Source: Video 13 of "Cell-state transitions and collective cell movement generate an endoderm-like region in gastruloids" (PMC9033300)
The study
The authors grow 3D aggregates of mouse embryonic stem cells (gastruloids) in Activin and FGF, with a pulse of the Wnt agonist Chiron from 48 to 72 h after plating, and follow cell movement, aggregate shape and marker expression.

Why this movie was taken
It is one of several live two-photon movies made near the aggregate midplane to measure cell movements. Left: sulforhodamine B (SRB) added to the medium, showing intercellular space and cell contours; dead cells and small, probably vesicular spots appear much brighter. Right: T-Bra-GFP, reporting the transcription factor Brachyury. A Chiron-pulsed aggregate is presumed, as no condition is printed. Images in the study were registered to remove rotation and drift. Clock 78.0 to 97.9 h; the paper gives 2 to 4 min between frames. Scale bar 100 µm.

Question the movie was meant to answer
How do cells move, and do aggregate shape and reporter signal change over this period?

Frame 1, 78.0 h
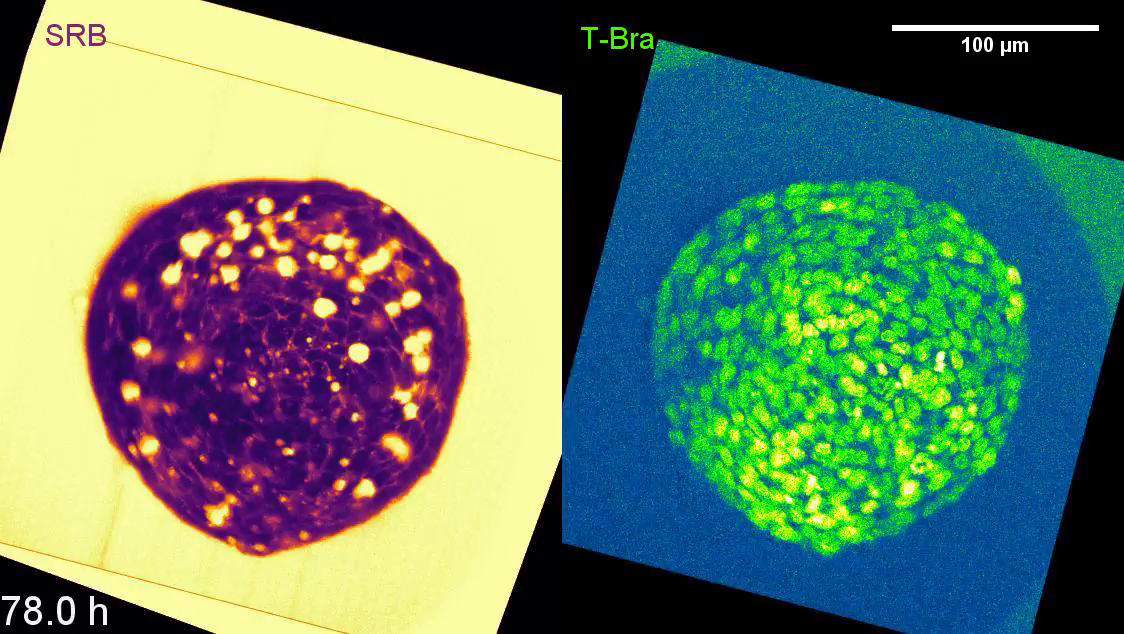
This gastruloid is a ball of mouse embryonic stem cells, about 180 µm across, leaving pluripotency without the extraembryonic tissues that would normally pattern an embryo. More than 200 nuclei lie in this one section, so the whole ball probably holds a few thousand cells. In the mouse, Wnt and Nodal/Activin signalling switch on Brachyury in the primitive streak, where cells loosen epithelial contacts and become mesoderm or endoderm. Here Activin, FGF and a presumed Chiron pulse supply those cues to all cells, so any axis must come largely from the cells themselves, through signalling, sorting and movement. The movie asks whether flows, shape and T-Bra pattern change together.

Six hours after the pulse would have ended, most cells already express T-Bra-GFP, but unevenly: the core and the slightly pointed end are strongest, and one flank is weaker. Polarity may therefore be starting, although GFP persistence and imaging depth also affect brightness. The aggregate is still nearly round, with a smooth, continuous margin. SRB outlines closely packed cells, with thin intercellular spaces clearest in the core, and shows no large cavity. Dead cells, strongly filled with dye, cluster beneath the surface opposite the pointed end and along the flanks; the smaller spots in the core are probably vesicles. One frame cannot reveal movement.

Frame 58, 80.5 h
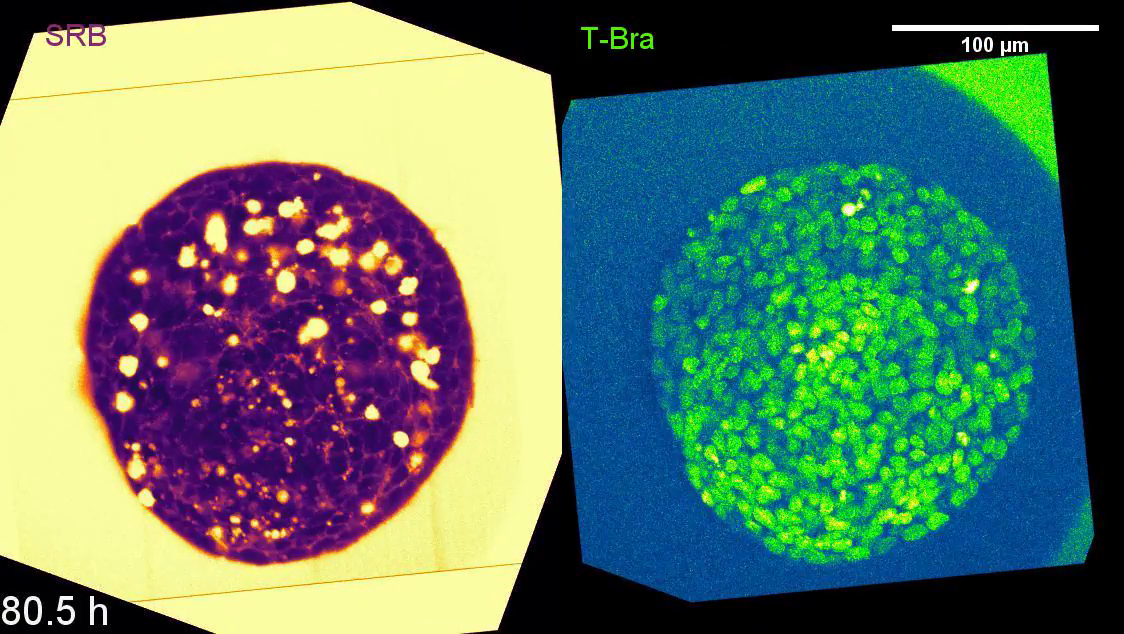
The gastruloid is starting to circulate its tissue as it sorts into T-Bra-high and T-Bra-low regions. Dead cells act as passive markers: along both flanks many shift toward the dead-cell-rich pole, some by about 10 µm, while those in the core move about 10 µm the opposite way. Drift or rotation of the whole ball would not carry both flanks one way and the core the other, so tissue is probably flowing as a loop, although living cells are not followed individually.

The ball also begins to lengthen along this axis, from about 180 to 194 µm, while its width stays near 187 µm, so it still looks almost round. The pointed end fades early, along with a probable change of section, and says little about the axis.

Reporter signal falls across the aggregate, with an early drop in the first half hour that the changed section may partly explain. It then keeps fading at the pole rich in dead cells and along the flanks, while the core and opposite half stay brighter. Bleaching or depth could dim GFP, but would not readily explain this asymmetry. Cells at the weaker pole have probably reduced T-Bra transcription while existing GFP decays; cells carried by the flow could contribute. Small SRB spots, probably vesicles, become more numerous in the core and T-Bra-high half, perhaps reflecting continued dye uptake.

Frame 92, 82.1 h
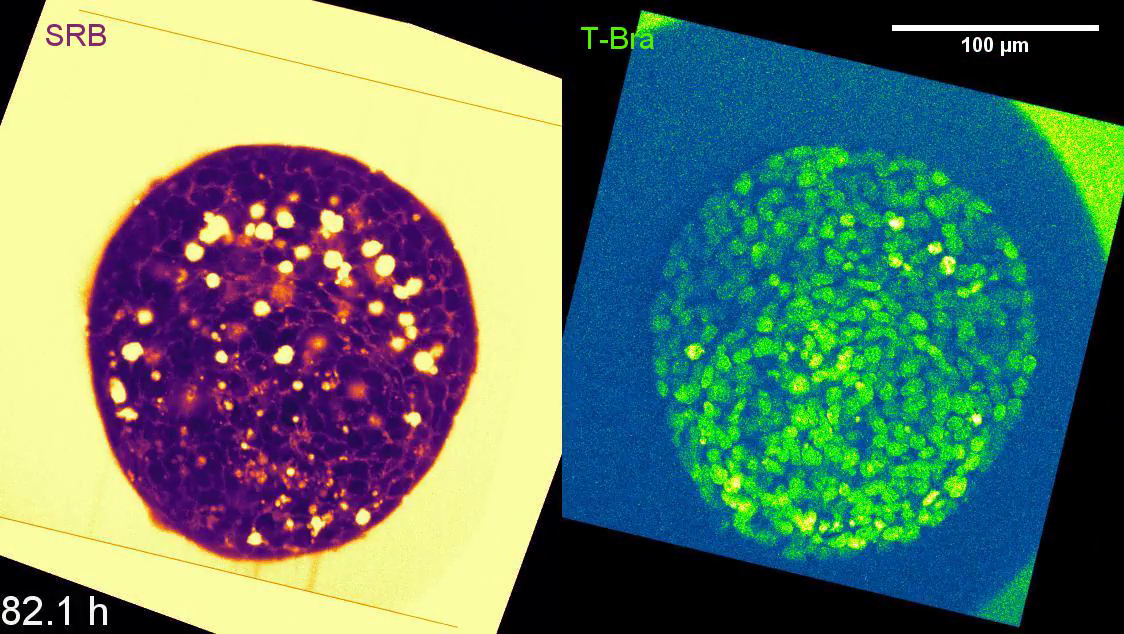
The gastruloid is strengthening its T-Bra asymmetry while it keeps circulating tissue and slowly lengthens. Cells beneath the surface at the dead-cell-rich pole and along its flanks fade further, while the core and opposite half keep more T-Bra-GFP. Decline is not uniform, since a thin cap of cells at the weak pole's surface remains moderately positive. Probably T-Bra transcription is falling at different rates in different places as existing GFP decays, though cell exchange could add to this. The compact bright spots in the weak region match SRB-filled dead cells, so they are probably autofluorescence or dye bleed-through rather than new T-Bra-high cells.

Corpses in the core move another 5 to 13 µm away from the weak pole, while several along the flanks move up to 7 µm toward it, which continues the earlier counterflow. Living cells are probably being delivered to the weak pole, because the corpse-free layer there thickens from about 20 to 30 µm. The pole-to-pole length rises from about 194 to 200 µm at constant width and the T-Bra-high end tapers a little, giving a faintly egg-shaped outline; a shift of focal plane could account for part of this. SRB outlines cells near the weak pole more distinctly, perhaps through slight widening of intercellular spaces.

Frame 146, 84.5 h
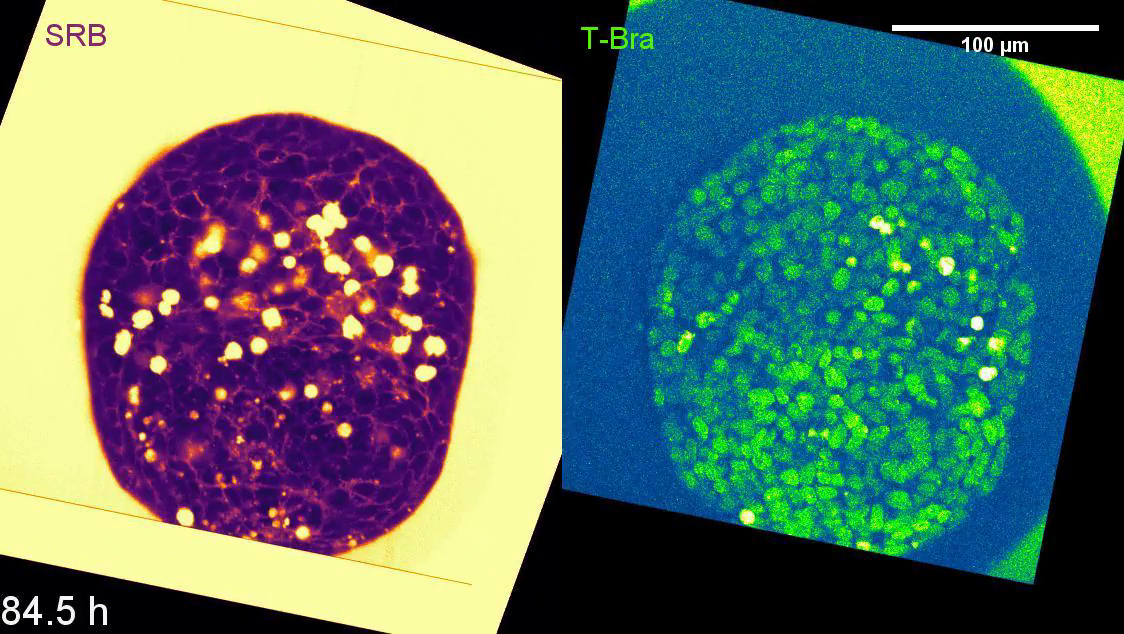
The gastruloid is lengthening faster along its T-Bra axis. After about 2 to 3 µm per hour between 82.1 and 83.3 h, the axis grows by nearly 8 µm per hour, reaching at least 213 µm, while the width stays near 188 µm. The T-Bra-high end now reaches the edge of the field, so this is a minimum. The flanks straighten, with a shallow dent on one. Isotropic growth from proliferation would not favour one axis, so cells are probably rearranging, although a focal shift could contribute.

The flow that began earlier also strengthens. Corpses in the core travel roughly 10 to 20 µm toward the T-Bra-high end, while several along the flanks travel 5 to 20 µm the other way. The corpse-free cap of living cells at the weak pole thickens from roughly 30 to 50 µm, and the corpses end up as a band across the middle. Flank flow probably feeds this cap, although living cells are not tracked.

T-Bra-GFP dims in both halves yet stays stronger opposite the cap, suggesting falling reporter production with the polarity kept; bleaching may add to it. SRB outlines the cap cells clearly, so they remain cohesive.

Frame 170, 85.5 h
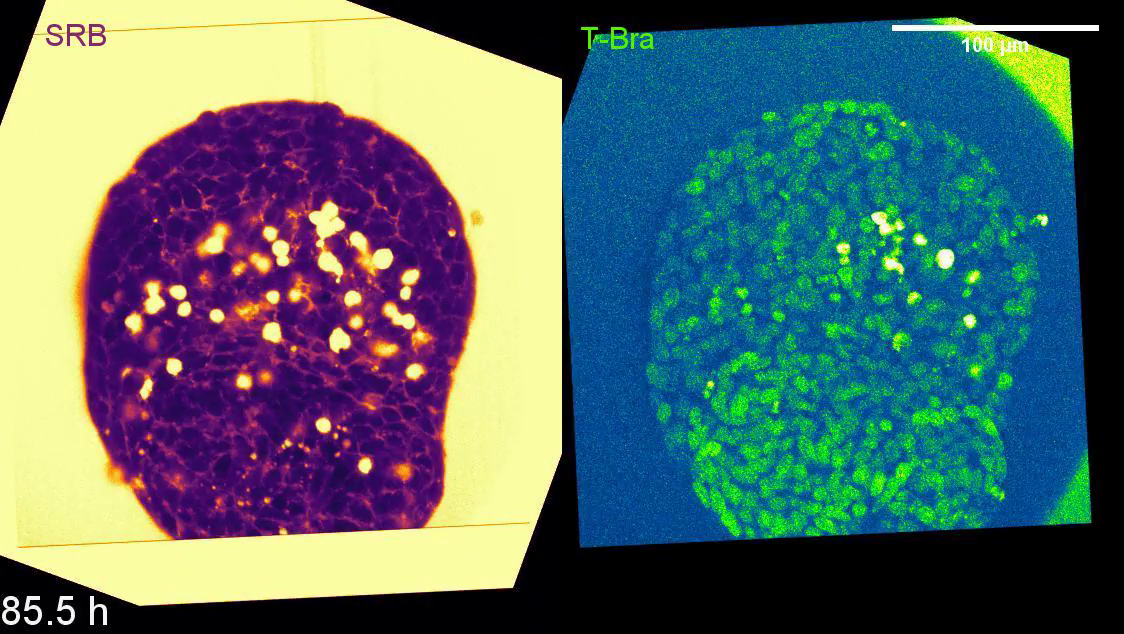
The gastruloid is turning its T-Bra asymmetry into a shape boundary. A notch deepens from about 85.0 h on one flank, where T-Bra-high cells meet the fading half, so the T-Bra-high part becomes a narrower lobe. Sorting with tension or differential adhesion at the interface could produce this, but tension is not measured here.

Elongation continues within the tissue: two corpses deep in the T-Bra-high half move steadily away from the nearly stationary central cluster, by about 15 µm in an hour. Corpses along the flanks move inward by about 4 to 6 µm, consistent with cells converging as the axis lengthens. The counterflow is now lopsided. Under the flank opposite the notch, corpses shift a few micrometres toward the blunt end, and one at the T-Bra-high margin slides the same way, toward the waist. On the notched flank they hardly move along the axis.

T-Bra-GFP dims further in the blunt half and persists in the lobe, making the border clearer. The lobe's tip is now out of view, so total length is unknown.

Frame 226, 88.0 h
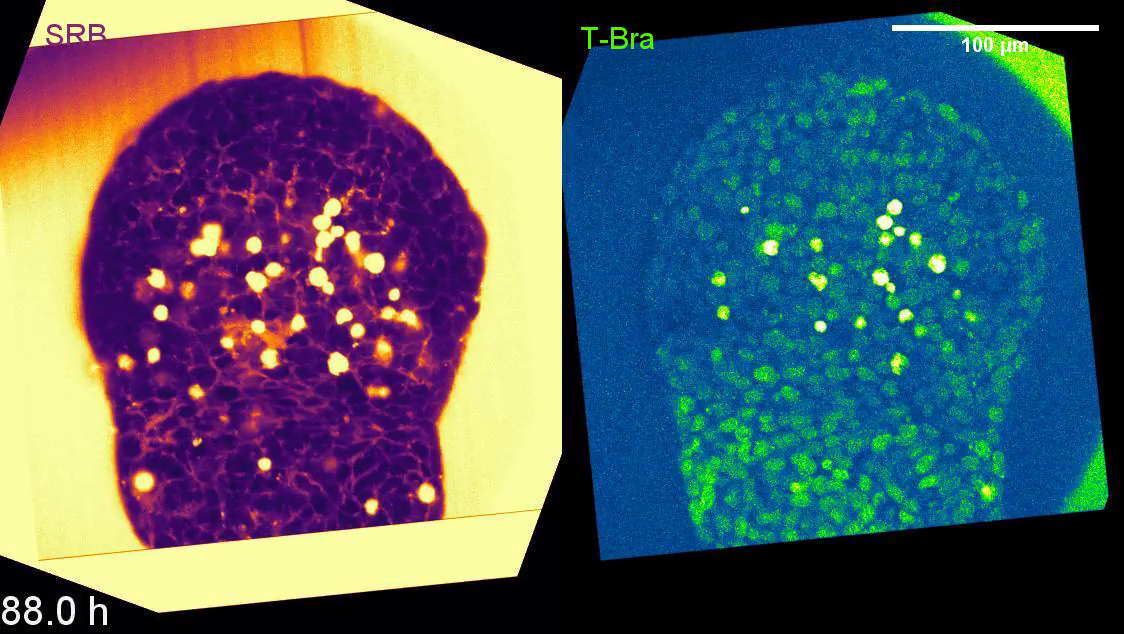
The gastruloid is now forming a distinct T-Bra-high trunk below a rounded, T-Bra-low head. A second, shallower notch becomes clear on the opposite flank by about 87 h, so the waist becomes two-sided. By 88.0 h the trunk is nearly parallel-sided, about 155 µm wide against 195 µm for the head. The corpse-free cap has thickened again, from roughly 50 to 64 µm.

Corpses near the new notch show the counterflow continuing: one just beneath the surface travels about 17 µm toward the head, while a deeper neighbour moves inward and about 12 µm toward the trunk. Tissue is probably still recirculating, perhaps driven by unequal tension between the two cell populations. Many core cells near the waist are stretched across the axis, consistent with either mediolateral intercalation or axial compression.

T-Bra-GFP becomes faint throughout the head and falls more slowly in the trunk, so reporter production is probably being maintained there; late shading of the medium may exaggerate dimming along one side of the head.

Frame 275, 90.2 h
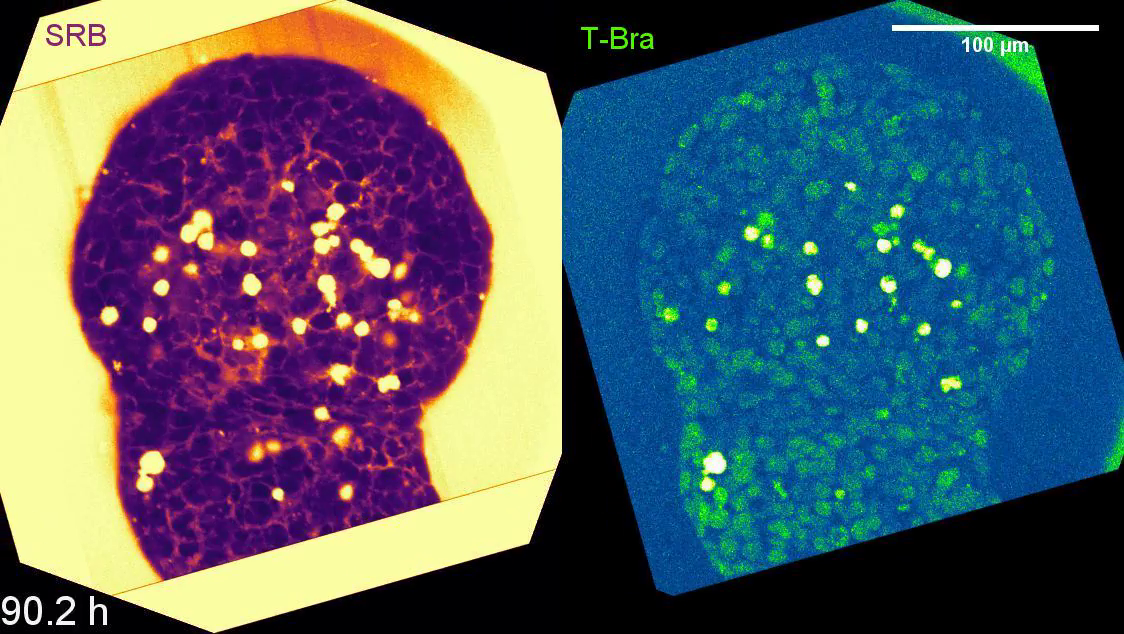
The gastruloid is pinching its T-Bra-low head off from the T-Bra-high trunk more sharply while tissue keeps recirculating. One notch steepens steadily, cutting about 8 µm inward, and the waist narrows from roughly 155 to 147 µm as the head widens to about 204 µm. The two populations are probably minimising their shared interface, as tissues with different surface tension or adhesion would, though active contraction at the neck is also possible.

Corpses strengthen the counterflow reading: one beneath the flank opposite the sharper notch travels about 24 µm toward the head, its neighbour about 14 µm, and trunk corpses on that flank follow. Central corpses barely move or drift 5 to 7 µm trunkward. The gap between the main corpse cluster and the head's pole grows from about 64 to 75 µm.

T-Bra-GFP now dims clearly in the trunk too, staying strongest along one flank, which weakens my earlier inference of maintained production; bleaching may contribute. Head nuclei look clearer as shading lifts, so renewed expression need not be invoked.

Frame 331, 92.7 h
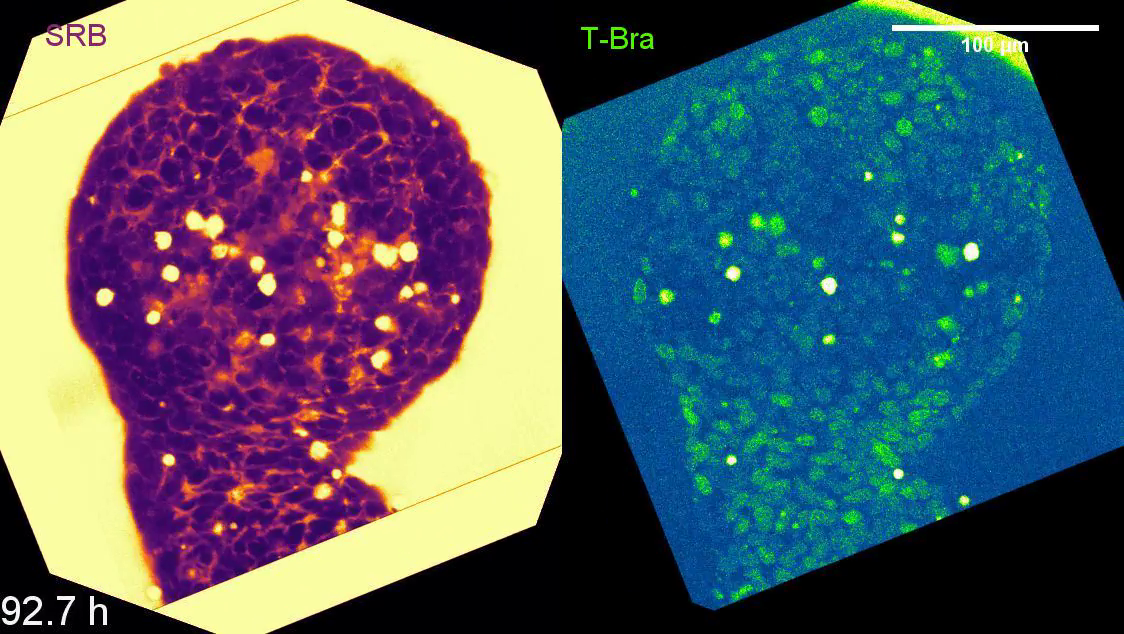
The gastruloid is tightening its neck from one side, turning the sharper notch into a deep cleft. The waist narrows from about 147 to 105 µm, mostly after 91.4 h, while head width hardly changes and the opposite flank barely indents. The margin moves in about 36 µm, but a corpse beneath it only about 11 µm, so living cells have left the strip between them, probably by sliding along the flank or out of plane. Neck cells lie stretched across the axis toward the cleft, consistent with local contraction or compression from bending, and SRB shows wider spaces among them. Several corpses leave the plane, so a focal shift may exaggerate the narrowing.

Recirculation continues: central trunk corpses travel 14 to 18 µm trunkward, while flank corpses in the head move about 10 µm the other way.

T-Bra-GFP persists in the trunk and in elongated neck nuclei, and fades in the head's centre. Scattered cap nuclei look brighter, but changed focus could explain this without renewed transcription.

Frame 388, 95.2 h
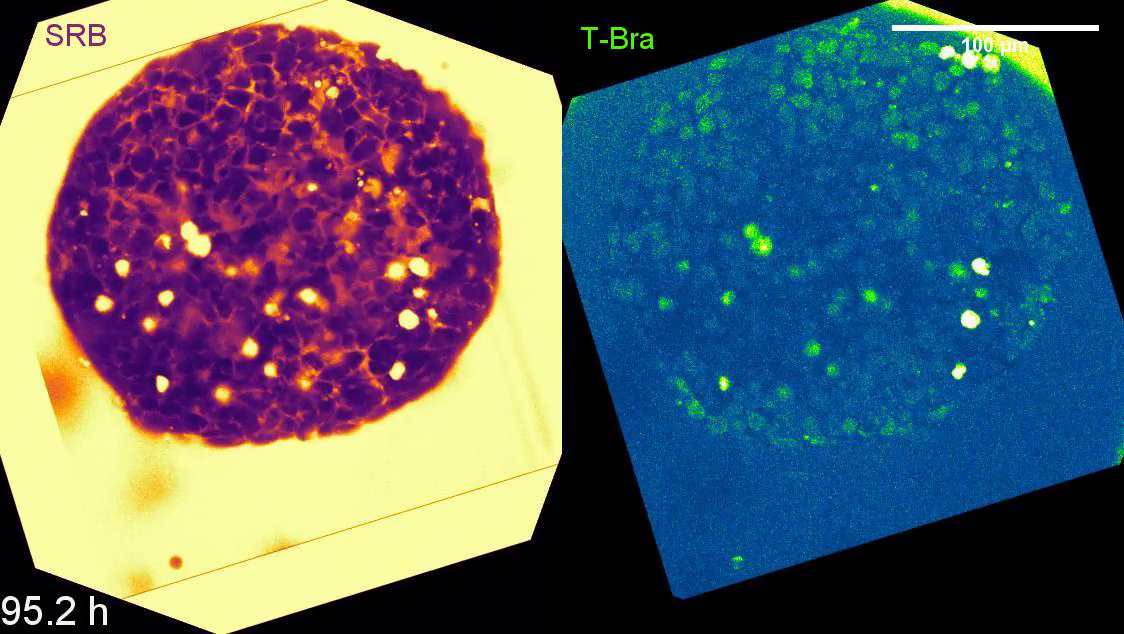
The T-Bra-high trunk separates from the head in this optical plane, and the head then rounds up alone. The opposite flank finally indents too: the neck narrows from about 105 to 60 µm by 93.5 h and 40 µm by 93.9 h, with dye-filled gaps and loose cells. The last bridge is then lost within one scan interval, and no connection remains from 94.0 h. The head's own section does not jump at that moment, so the loss reflects a local event: the thinned neck may have torn, or the trunk may have swung out of plane. Loose T-Bra-positive bodies left in the gap would fit tearing. Slow movement in depth is also likely, because more corpses than usual leave the section between 92 and 94 h while others appear near the former neck, and hazy SRB would also arise where the section grazes the neck's surface. My earlier reading of the cleft as active tightening may therefore have been too strong.

The former neck first leaves a flattened edge and a corner, which smooth out by 95.2 h as the head widens to about 217 µm. Surface tension of cohesive tissue could do this, though changing depth may contribute.

T-Bra-GFP was still high in the trunk, relative to the head, when last seen. Weakly positive nuclei remain at the old neck and in the cap, with little signal in the core.

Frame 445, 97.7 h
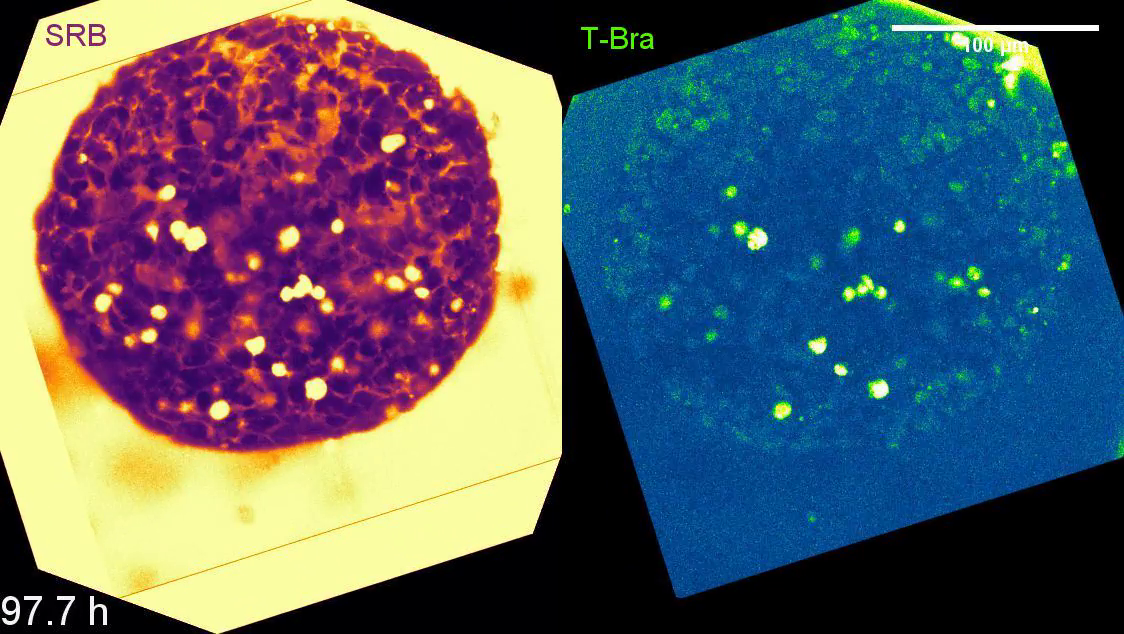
The head is settling into a compact, nearly round body, and its in-plane flow has slowed. The last flattening at the old neck is gone, and the section grows about 3% along both axes to roughly 227 by 210 µm, without lengthening. Cohesive tissue relaxing under surface tension would round up this way; the growth could come from proliferation or a changed section depth.

Central corpses move only about 5 µm. Two on one flank move 7 to 10 µm toward the old neck, opposite to the earlier flank flow, so the recirculation that accompanied neck formation has probably weakened. Several corpses gradually enter the plane while others fade, so the tissue or focus is still shifting in depth, and motion along that axis may be missed.

T-Bra-GFP dims further in nuclei at the old neck and in the cap, suggesting continued decay with little new transcription, though depth and bleaching contribute. The bright GFP-channel spots match corpses. SRB-filled spaces widen in the cap, perhaps through looser packing there. The trunk does not return to view, so its fate remains unknown.

